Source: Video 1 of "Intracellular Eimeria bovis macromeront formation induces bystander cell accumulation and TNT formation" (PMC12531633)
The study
The authors infect primary bovine umbilical vein endothelial cells (BUVEC) with sporozoites of Eimeria bovis, an intracellular parasite of cattle, and study contacts between cells, including tunnelling nanotubes (TNTs), thin membrane bridges that can link separate cells.

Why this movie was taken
It is a live-cell recording of sparsely grown, E. bovis-infected BUVEC, 4 days after infection, kept at 37°C and 5% CO2. MitoView Green labels mitochondria. The paper does not explain the red rims and specks; they may come from the display colours. No separate parasite marker is described. The paper describes the two cells joined by a thin line as infected and the line as a TNT. The blue cross and line are an added tracking overlay on one stained spot. Single panel, widefield microscope; printed clock 01:30 to 25:30 (min:s), 17 frames, about 1.5 min apart. Scale bar 50 µm.

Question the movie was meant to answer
What do stained mitochondria in and between these cells do over time, and if any move, how fast?

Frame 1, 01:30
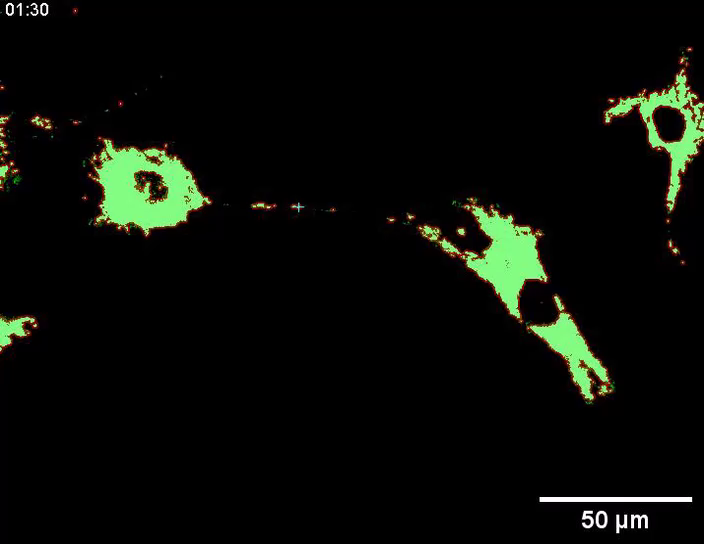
These are bovine endothelial cells four days into infection with E. bovis, a parasite that grows inside a vacuole and depends on its host cell for nutrients and energy. In such cells, motors carry mitochondria along microtubules, and shorter moves can use actin. In other systems, TNTs, which are actin-based and sometimes also contain microtubules, can pass mitochondria between cells. The experiment asks whether that happens here, and how fast.

At this point most of the mitochondria are packed in the cell bodies, where MitoView signal is too dense to separate single organelles. They surround unstained rounded spaces, probably nuclei; without a parasite marker, a vacuole cannot be excluded, especially for the roughly 13 µm space in the spindle-shaped cell. Mitochondria also extend into that cell's tapering arms, as they do in the branched neighbour.

Between the rounded cell and the spindle-shaped cell, small stained bodies, probably single mitochondria or short clusters, lie in a row across a gap of about 60 µm. The membrane is unlabelled, so the bridge is inferred from this alignment and the authors' identification. The tracked body sits about 30 µm from the rounded cell's tip, near mid-bridge. One frame cannot show whether it is moving, or which cell it came from.

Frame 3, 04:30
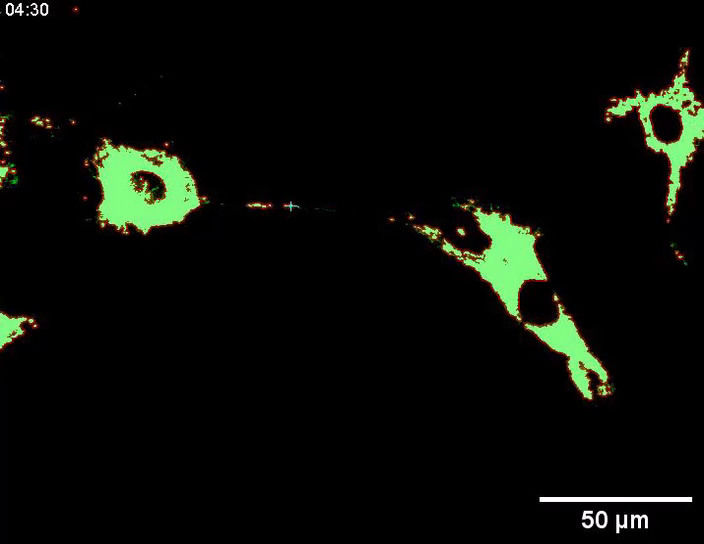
The tracked mitochondrial body is creeping along the bridge toward the rounded cell, covering about 2.5 µm in 3 min in two similar steps of just over 1 µm. That is about 0.8 µm/min (0.014 µm/s), far below the more than 0.15 µm/s used to define fast microtubule-based runs in fibroblasts (PMC5793800). It is about half the mean of 0.028 µm/s measured for mitochondria in lymphoma-cell TNTs, where movement starts and stops (PMC11011538); pauses or reversals between frames would be missed here too. The neighbouring cluster nearer the rounded cell shifts the same way by roughly 1.5 µm, and so does a much fainter body ahead of it, while the bodies near the spindle-shaped cell barely move.

This shared direction could reflect slow motor transport or bridge contents being pulled as the rounded cell's tip draws back by about 1 µm; the unlabelled membrane cannot separate these. No mitochondrion has visibly passed from one cell to the other.

In the spindle-shaped cell, the short mitochondrial strand beside the rounded space looks thinner from 03:00, but weak stain still traces it. It has probably dimmed rather than withdrawn, since several faint bodies elsewhere also dim through bleaching or focus.

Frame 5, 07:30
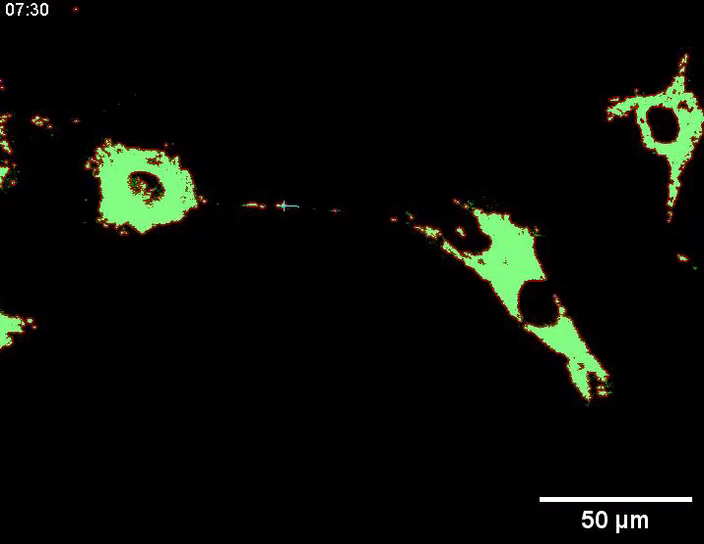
The tracked mitochondrial body keeps moving toward the rounded cell at an almost unchanged pace, about 2.3 µm in 3 min in two steps of just over 1 µm. Its total is now nearly 5 µm in 6 min with no visible stop or reversal, so this looks like slow directed drift rather than back-and-forth jitter.

The cluster ahead of it moves the same way by roughly 1.5–2 µm, and the fainter leading body by about 1.5 µm, ending under 5 µm from a stained spot at the rounded cell's tip. That spot moves less than 0.5 µm and the edge of the dense mitochondria under 1 µm, while the bodies next to the spindle-shaped cell stay put or shift slightly the other way. Such a gradient, falling toward the cell, would fit bridge contents being gathered toward a nearly fixed root, but slow transport along the bridge's cytoskeleton remains possible.

Between the tracked body and the spindle-shaped cell, a compact stained spot is visible again at 06:00 and 07:30, where one lay at 01:30. It has probably come back into focus; it does not travel. Nothing has visibly entered either cell.

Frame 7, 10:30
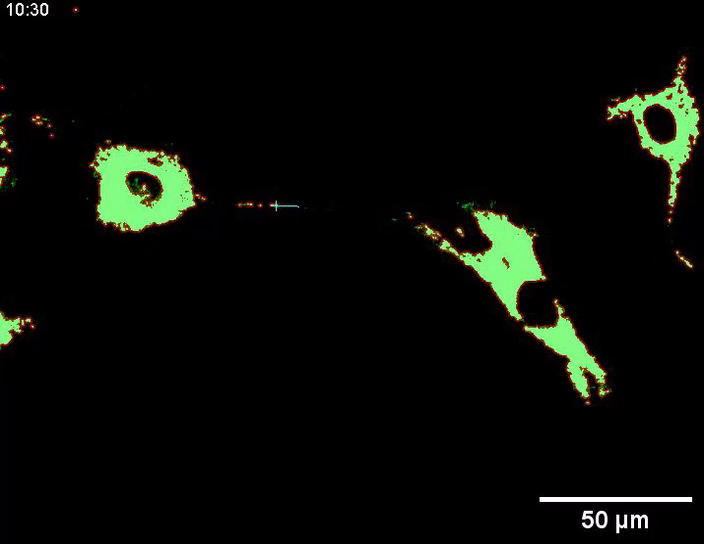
The tracked mitochondrial body travels about another 2–2.5 µm toward the rounded cell, roughly 1.5 µm in the first 90 s and 1 µm or less in the next. Its total is now about 7 µm in 9 min, near 0.8 µm/min (0.013 µm/s), still without visible reversal.

The cluster ahead advances only about 1 µm and separates into distinct spots, so the tracked body closes on it by about 1.5 µm. The stained spot at the rounded cell's tip stays put, so a rigid pull by that cell does not explain the motion. A bridge segment shortening toward a fixed root would move distant contents farther than near ones, and independent slow transport by motors could do the same, so the difference does not decide between them. The faint leading body creeps to about 3 µm from the tip spot while fading, too weak to show whether it will enter.

The compact spot behind fades in place, as do bodies near the spindle-shaped cell, so lost stain or focus is likelier than delivery. A weaker speck nearer the tracked body seems to follow it by about 3 µm. Below the branched cell, an apparently isolated mitochondrial body lengthens to about 7 µm, having stretched, joined a neighbour or come into focus. Its group has shifted 3–4 µm outward, away from that cell, since 01:30.

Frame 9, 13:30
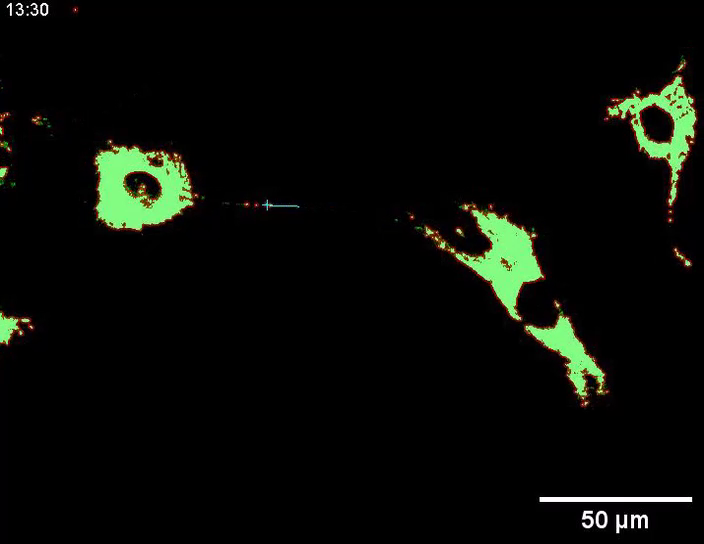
The tracked mitochondrial body is still heading toward the rounded cell, covering about 2.2 µm in 3 min. The tracking mark appears to hop by about 2 µm in the second 90 s, but it shifts from the body's rear to its front, so the body itself shows no clear burst. Its total is now about 9–10 µm in 12 min, and it remains about 21 µm from the spot at that cell's tip. The two distinct bodies ahead advance only about 1 µm, so the nearest gap narrows from roughly 4.5 to 3.5 µm. This graded motion fits a bridge segment shortening toward the cell as well as motors moving each body separately.

The leading stain extends away from the front of the cluster, reaching about 4 µm farther toward the rounded cell in 3 min. A mitochondrial body is probably leaving the cluster faster than the tracked one moves, but the stain is too faint to be sure it is one organelle. Such a separate run would favour motor transport.

Mitochondria at the bridge-facing side of the rounded cell, and around the branched cell's large unstained space, now show more gaps. They may be rearranging, but fading could also open gaps. At the spindle-shaped cell's upper edge, diffuse stain becomes discrete bodies, through mitochondria gathering or coming into focus. No transfer is visible.

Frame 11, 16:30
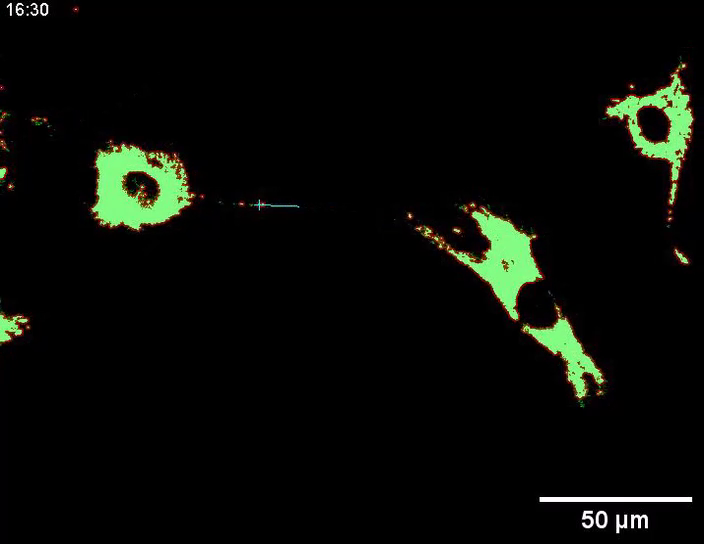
The tracked mitochondrial body keeps moving along the bridge toward the rounded cell, about 2–2.5 µm in 3 min. That makes about 11–13 µm in 15 min, again near 0.8 µm/min (0.013 µm/s), with roughly 22 µm left to that cell's dense mitochondria and 19 µm to the spot at its tip. So steady a pace at 90 s sampling suits continuous shortening or drift, or motors pausing too briefly to see.

The two bodies ahead advance together by about 1.5 µm while the cell tip scarcely moves, and the nearest gap falls to about 3 µm. A body farther ahead brightens at 15:00 as a distinct spot and advances by about 2 µm, ending about 6 µm from the tip spot. It lies where the stain stretched out from the cluster, so one mitochondrial body probably did separate. The nearest body ahead of the tracked one dims, so merging cannot be judged.

In the spindle-shaped cell, faint mitochondrial stain extends along the rounded space's margin, probably in a thin cytoplasmic rim. The body below the branched cell becomes one compact rod and starts back toward that cell, perhaps while contracting or fusing; focus could contribute. No mitochondrion has visibly entered either bridged cell.

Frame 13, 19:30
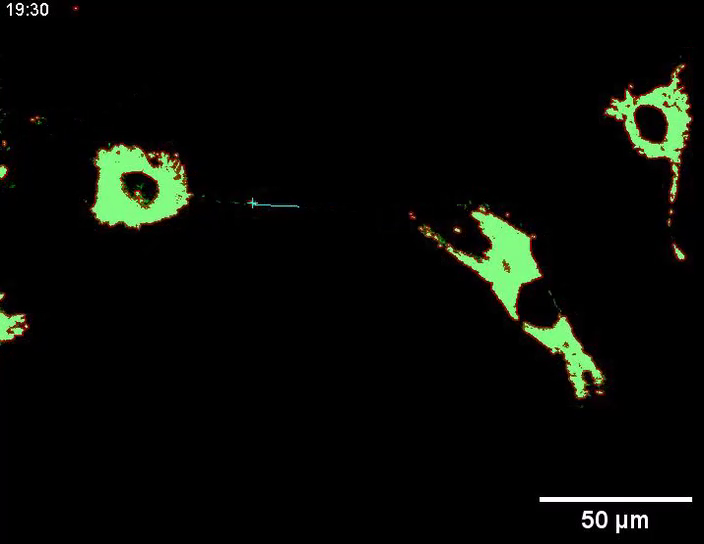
The tracked mitochondrial body is still being carried toward the rounded cell, with no sign of slowing. Its tracking mark advances about 2.3 µm in 3 min and the stained body itself perhaps 3 µm or slightly more. Its total is now roughly 15 µm in 18 min (0.8 µm/min, 0.014 µm/s), without visible reversal. About 20 µm is left to the cell's dense mitochondria but only about 16 µm to the spot at its tip, because the dense mass is drawing back from that spot.

Of the bodies ahead, the brighter creeps forward by just under 1 µm by 18:00, then loses its bright core. The spot at the rounded cell's tip dims in place without visibly entering, so fading or defocus explains it better than delivery. Faint stain persists along the row, so the bridge has probably not emptied.

Below the branched cell, the rod-shaped body moves about 1.5 µm toward that cell, and faint stain appears between it and the arm. It probably lies within a continuation of the arm. Having first shifted outward, it now moves inward, as mitochondria carried by opposing motors can, though a shifting process could also move it.

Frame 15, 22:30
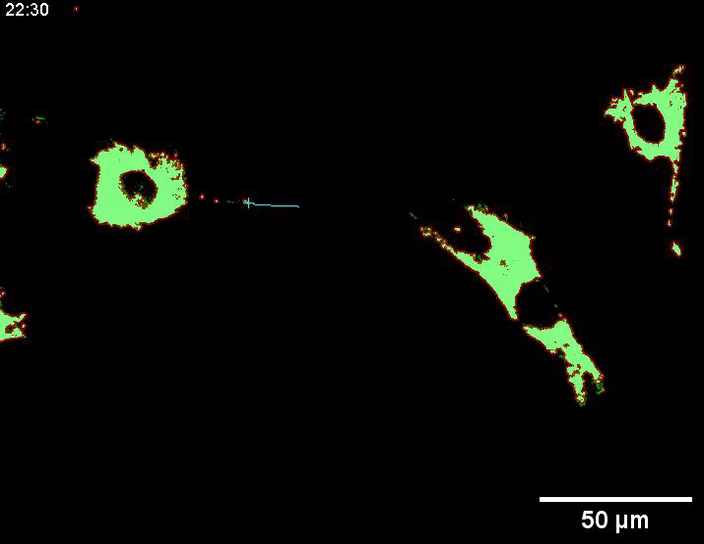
The tracked mitochondrial body is still heading toward the rounded cell. The tracking mark advances only about 1.3 µm in 3 min, but it falls behind the body at 22:30; the stained body itself moves about 2 µm, so a real slowing is not established. Its total is about 16.5–17 µm in 21 min.

The rounded cell's dense mitochondria draw back by about 1.5 µm, while the spot at its tip stays nearly in place. The mitochondrial mass is therefore withdrawing from the root of the bridge, and the root is not visibly being pulled along with it. Simple towing by the cell body would not explain the tracked body's movement; motor transport or shortening within the bridge would.

Distinct mitochondrial bodies reappear ahead of it at 21:00. At 22:30 two remain distinct, the spot at the tip and a leading body about 5 µm from it, which has advanced about 1 µm. The bridge therefore still holds mitochondria, and their earlier dimming was not permanent loss. Stain along the spindle-shaped cell's rim brightens and fades at the same times, so focus is the likelier cause.

The rod below the branched cell moves another 1.5 µm or so toward it. No transfer is visible.

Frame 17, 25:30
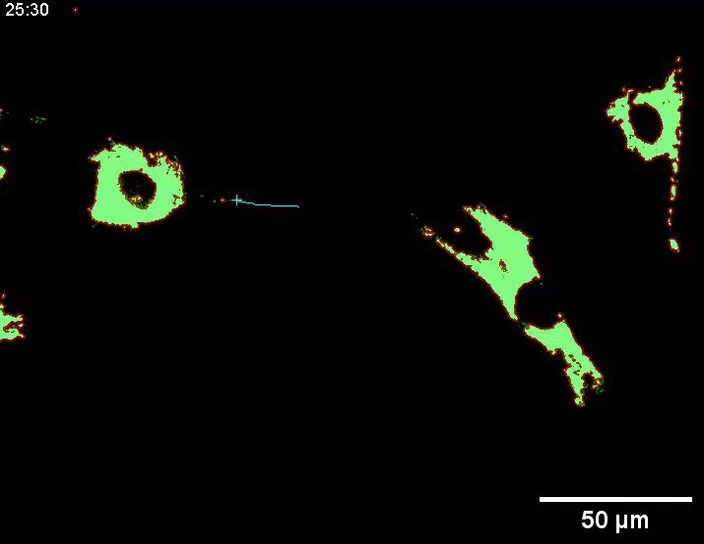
The tracked mitochondrial body continues toward the rounded cell. The tracking mark advances 3.8 µm in 3 min, but it also passes from the body's rear to its front; the stained body moves only about 2 µm, close to its average pace, so no burst of motor activity need be invoked. The cell's dense mitochondria draw back less than 1 µm and lie about 17 µm away; the faint spot still marking the tip is about 11–12 µm away.

A faint body just ahead seems to advance by about 2.5 µm and brighten, while the two bodies nearer the cell barely move and dim. Bridge mitochondria therefore do not travel as one rigid train. Movement that falls off toward the root fits a shortening bridge segment, or separate motors slowing near the cell.

In the branched cell's lower arm, mitochondria separate into discrete bodies and the rod shifts about 1 µm toward the cell body. The last stained beads of the arm hold their place, so slow transport within the process is likelier than retraction of the whole arm.

Overall, the tracked body moved about 19–20 µm in 24 min (0.8 µm/min, 0.013–0.014 µm/s) without visible reversal. This shows directed movement along the bridge, but not delivery into the rounded cell or the body's cell of origin.

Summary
Sparsely grown, *E. bovis*-infected endothelial cells keep most mitochondria in dense masses around unstained spaces, probably nuclei, with small numbers extending into thin processes. Between the rounded and spindle-shaped cells, a row of MitoView-positive bodies marks the bridge the authors identify as a TNT. From 01:30 to 25:30, the tracked body moves toward the rounded cell without visible reversal, at about 0.8 µm/min. The tracking mark seems to slow after 19:30 and speed up after 22:30, but it shifts along the body by over 1 µm; the stained body itself keeps a fairly even pace.

The rounded cell's dense mitochondria draw back by about 8 µm, but a stained spot at its tip moves only about 2 µm, mostly before 06:00, and then stays put. The root of the bridge is therefore not visibly towed. The tracked body and the two stained bodies ahead move about 19, 15 and 13 µm, each ending at roughly 40% of its starting distance from that spot. Such proportional movement fits shortening of this part of the bridge toward the rounded cell; separate slow motor transport could also produce it. Stained bodies nearer the spindle-shaped cell fade while moving less than 2 µm, so the whole bridge is not shortening evenly.

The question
The movie answers this partly. Mitochondria remain concentrated in the cell bodies, while several stained bodies move along the bridge: the tracked one by about 19–20 µm in 24 min, or 0.8 µm/min (0.013–0.014 µm/s). The frames at 01:30, 07:30, 13:30, 19:30 and 25:30 show this clearly. Mitochondria in lymphoma-cell TNTs average about 0.028 µm/s, with stops (PMC11011538). Relative to the receding dense mass, net approach is only about 0.5 µm/min. These averages would miss brief runs or pauses between frames. Transfer is not shown: the tracked body is already mid-bridge at 01:30 and still outside the rounded cell's main stained mass at 25:30, and a fainter leading body is lost about 3 µm short of the tip spot after 10:30. Neither the origin, the motor, nor membrane continuity can be determined.

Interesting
The branched cell's central space shifts about 8 µm toward the bridged cells, while its opposite stained edge retracts and the tip of its facing arm stays nearly fixed. The cell may be migrating. In its lower arm, a mitochondrial group first moves 3–4 µm outward, then about 5 µm back, while the arm's last beads stay put, so two-way transport in a thin process is likelier than simple towing. I am fairly confident of the shifts, less of migration; membrane and nuclear labels would test it.

The rounded cell's bridge-facing mitochondria retract while its far side stays nearly fixed and its central space shifts nearly 5 µm away from the bridge. Actomyosin contraction may draw the contents back, leaving the tip as a thin process continuous with the bridge. Confidence is high for the mitochondrial retraction, low for contraction; membrane imaging during myosin II inhibition, and microtubule disruption separately, could distinguish shortening from motor transport.

Mitochondria form nearly closed rings around the spaces in the rounded and branched cells, but leave much of the spindle-shaped cell's 13 µm space unbordered. This could reflect a parasite vacuole, or simply nuclear position or focus. Confidence is low; DNA and parasite labels with confocal sections would decide.

